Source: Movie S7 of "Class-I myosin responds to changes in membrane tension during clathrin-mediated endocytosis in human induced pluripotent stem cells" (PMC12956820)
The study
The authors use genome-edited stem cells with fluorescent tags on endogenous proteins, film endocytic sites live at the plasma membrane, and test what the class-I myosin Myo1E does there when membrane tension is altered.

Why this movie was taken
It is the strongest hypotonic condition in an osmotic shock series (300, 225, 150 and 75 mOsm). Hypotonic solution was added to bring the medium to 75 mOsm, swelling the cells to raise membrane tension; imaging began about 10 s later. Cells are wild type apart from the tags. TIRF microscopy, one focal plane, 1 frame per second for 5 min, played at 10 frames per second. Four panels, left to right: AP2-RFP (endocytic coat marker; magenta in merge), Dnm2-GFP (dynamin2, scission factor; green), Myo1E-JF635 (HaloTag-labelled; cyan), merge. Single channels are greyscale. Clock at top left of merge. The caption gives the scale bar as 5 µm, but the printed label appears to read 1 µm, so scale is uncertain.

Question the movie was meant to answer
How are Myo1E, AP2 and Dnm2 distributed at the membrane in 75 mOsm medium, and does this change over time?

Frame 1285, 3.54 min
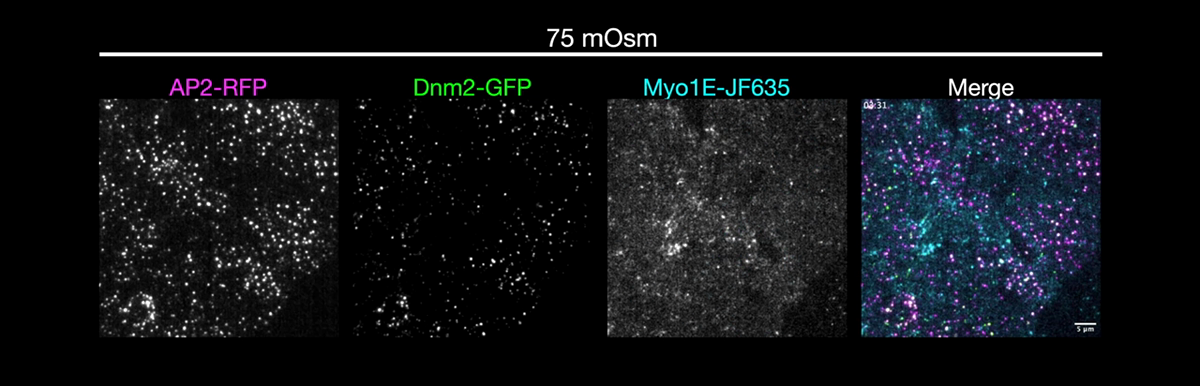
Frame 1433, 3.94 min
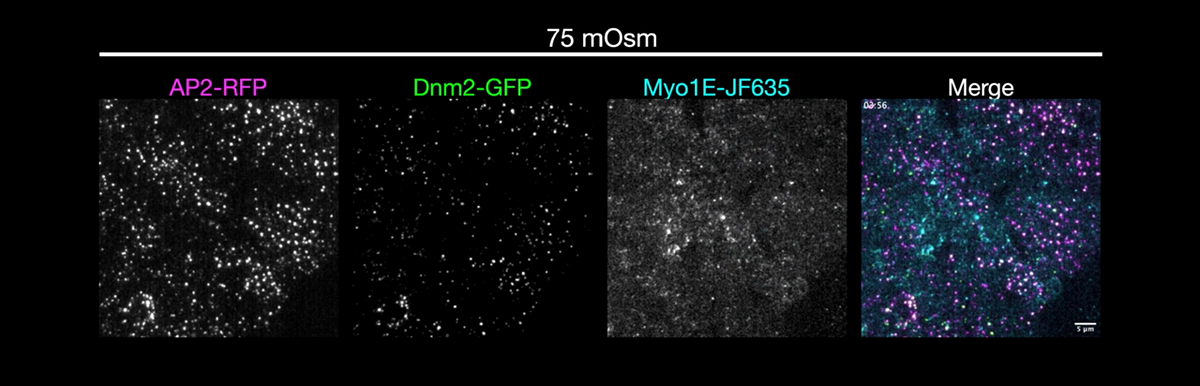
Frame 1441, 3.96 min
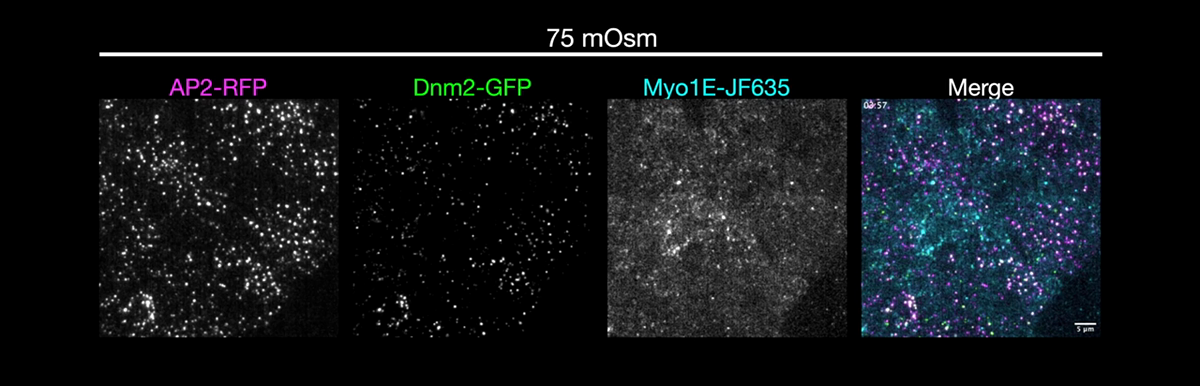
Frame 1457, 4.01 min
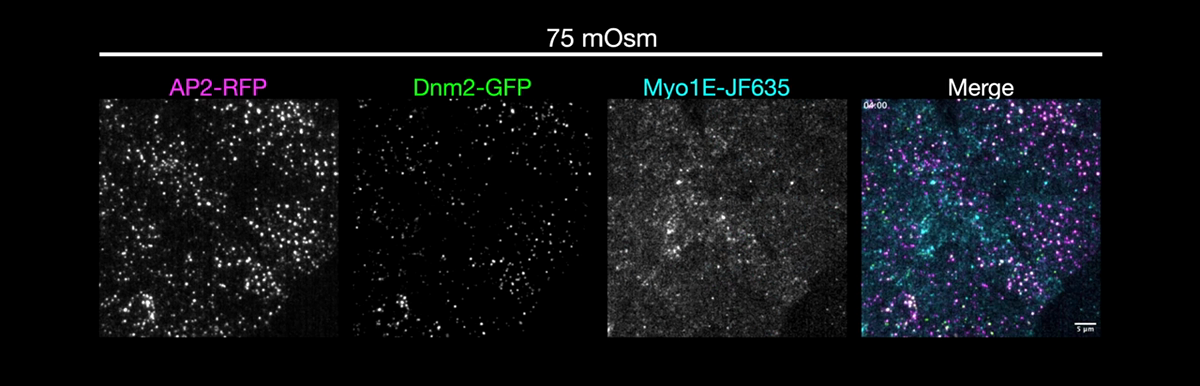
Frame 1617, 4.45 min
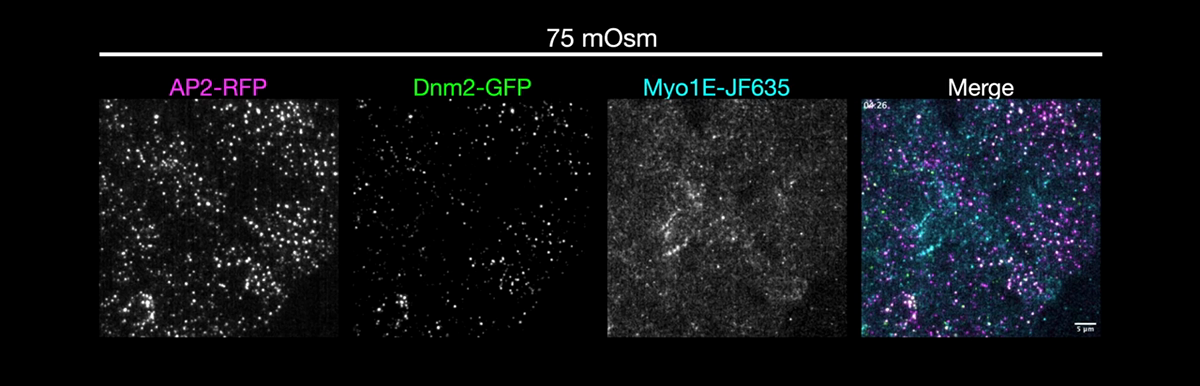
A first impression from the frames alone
The Myo1E domain slowly relocates toward the upper AP2 cluster while that cluster thins. Seen: early in the movie Myo1E lies mainly in two patches and the arch between them. From about 3.1 min the limb beside the dark line fades. Signal then appears higher up: a punctum, crossing strands at about 3.57 min, a granular patch from about 4.28 min, and another patch further toward the cluster by 5.00 min. Over the same period the upper AP2 cluster loosens and loses sites. The notes treat the rearrangements as back-and-forth remodelling in one area, but on the minute scale there appears to be a directional shift. Inference: a cortical actin front or wave carrying Myo1E may be moving into a field of long-lived pits and helping to clear them. The reverse is also possible, with lost coats freeing membrane for cortical assembly. One example cannot separate these, and differential membrane–glass contact could mimic a shift.

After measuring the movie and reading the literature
Myo1E area spreads upward; pit-clearing not shown
In one movie of cells swollen by very dilute medium, one area rich in the motor protein Myo1E slowly spread into a neighbouring group of endocytic sites; 5 of 10 strongly reached sites were lost, but so were about half of 16 nearby sites it never reached, so there is no good evidence that Myo1E cleared them.

The question is whether a Myo1E-rich area in a swollen stem-cell colony moves into a neighbouring field of clathrin pits and clears them. There is one domain in one movie, with no replicate, no membrane or actin marker and no inhibitor, so cause cannot be tested here.

The movement is seen, but as an extension. The centre of the brightest tenth of Myo1E moved about 16 pixels upward after drift correction, and the share above y=110 rose from 0.03 to 0.33. Late raw Myo1E in the lower cluster rose from 36 to 43 while nearby membrane fell by about a fifth. The left base never faded; only the right limb did, and the gap between base and cluster had been filling from the start. How unusual this is remains open. Isotonic S6 moved about 2 pixels by the same measure, but 11 at a stricter cut-off, and the ArpC3 networks in S9 and S10 wandered 10-15 pixels and came back.

The cluster dims rather than empties: AP2 signal 0.83, detectable core sites 38 to 37. A left-hand field that gained no Myo1E dimmed equally, though several other fields did not.

The clearing idea is not supported. Across 304 sites, AP2 loss did not follow Myo1E gain (rho -0.05). Half of ten strongly reached cluster sites were lost, and so were half of sixteen unreached sites to the left, at the same time. That control field was chosen knowing it had dimmed, so it shows Myo1E is not needed, not that it has no effect. Losses in both places followed a dynamin signal, as ordinary late scission would.

Several measurements point the other way. The twelve most exposed sites lost 42% against 14% elsewhere (p=0.055 after allowing for spatial clustering). Inside the cluster, high-gain sites lost 50% against about 20% of the rest. Late Myo1E level correlated weakly with loss. Myo1E rose first at five of six lost sites, but five of eleven reached sites kept their coats. This overlaps with the paper's own finding that Myo1E joins stalled sites.

Changed contact with the glass is unlikely for the upward patch, because Myo1E rises where AP2 falls, but no marker settles it. Branched actin is inferred from Fig. 5 and aspiration data.

The paper reports redistribution to boundaries and more persistent sites, not this shift. Moving cortical domains with class-I myosin (PMC3991602) or Arp2/3 (PMC3206032) are known. What remains new is one slow extension in one movie; the pit-clearing idea is a weak lead.

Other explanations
1) Myo1E/actin front helps clear stalled pits (about 0.17). For: the against-list above; at 5 of 6 reached sites that fell to half AP2, the Myo1E rise came 0.2-0.9 min earlier, though the order depends on thresholds and the sixth was reversed. Against: 5 of 11 reached sites kept AP2 (ratio 0.81-1.39); left-mid loss without Myo1E; permutation 0.055; no gain-loss relation in S9/S10 (knockout, so weak).
2) Coat loss frees membrane for cortex (about 0.05). For: lower-cluster AP2 was already falling by 1.5 min. Against: order at 5 of 6 sites; left-mid lost coats without Myo1E gain.
3) Membrane-glass contact (about 0.07). For: no membrane marker; could explain the limb fade. Against: Myo1E rises where AP2 falls, whereas approach or lifting should move both together.
4) Bleaching, drift, normalisation, or a fluctuation within normal wander (about 0.06). For: cell-wide Myo1E falls strongly, and S9 wanders 15 px. Against: fixed-area centroid and late raw rise agree after drift correction.

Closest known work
Nearest: PMC12956820 (source, opened): boundary redistribution and stalled-site recruitment reported. Left as new: only the minute-scale upward extension of one domain in one movie.
PMC3991602 (opened, passages): Dictyostelium myosin IB travels with ventral actin waves, enriched at the front; same kind, different organism, no coat loss in passages read.
PMC3206032 (opened, passages): Arp2/3-containing ventral actin waves in mammalian cells; not Myo1E, not osmotic.
PMC9217951 (opened, passages): hiPSC branched actin assembles at stalled sites before scission; site-level, no moving domain.
PMC3863413 (abstract only): Myo1E at lamellipodial actin and early adhesions.
PMC9045820 (abstract only): yeast endocytosis after hypotonic shock.
PMC13099599 (commentary): not available.

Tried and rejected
Fixed-threshold centroid: dropped, area above threshold grows. Front edge by profile: unstable, no speed quoted. Scale uncertain, so no µm. Gain-loss tests in S7 by window (gain >0.3): 31% of 13 vs 19%, 0% of 12 vs 12%, 31% of 16 vs 15%; none of S6 (1-3 gain sites, too few), S9 or S10 showed a gain effect. High late Myo1E level went with more loss in S7 (0.46 of 13, 0.29 of 14, 0.38 of 16; overall loss 12-19%), not permutation-tested; sites already high at 2-3 min lost 1 of 6. S10 showed a weak level effect (rho -0.176, p=0.012 in the last window), though it lacks Myo1E. The 0.4 gain cut-off was chosen after looking.

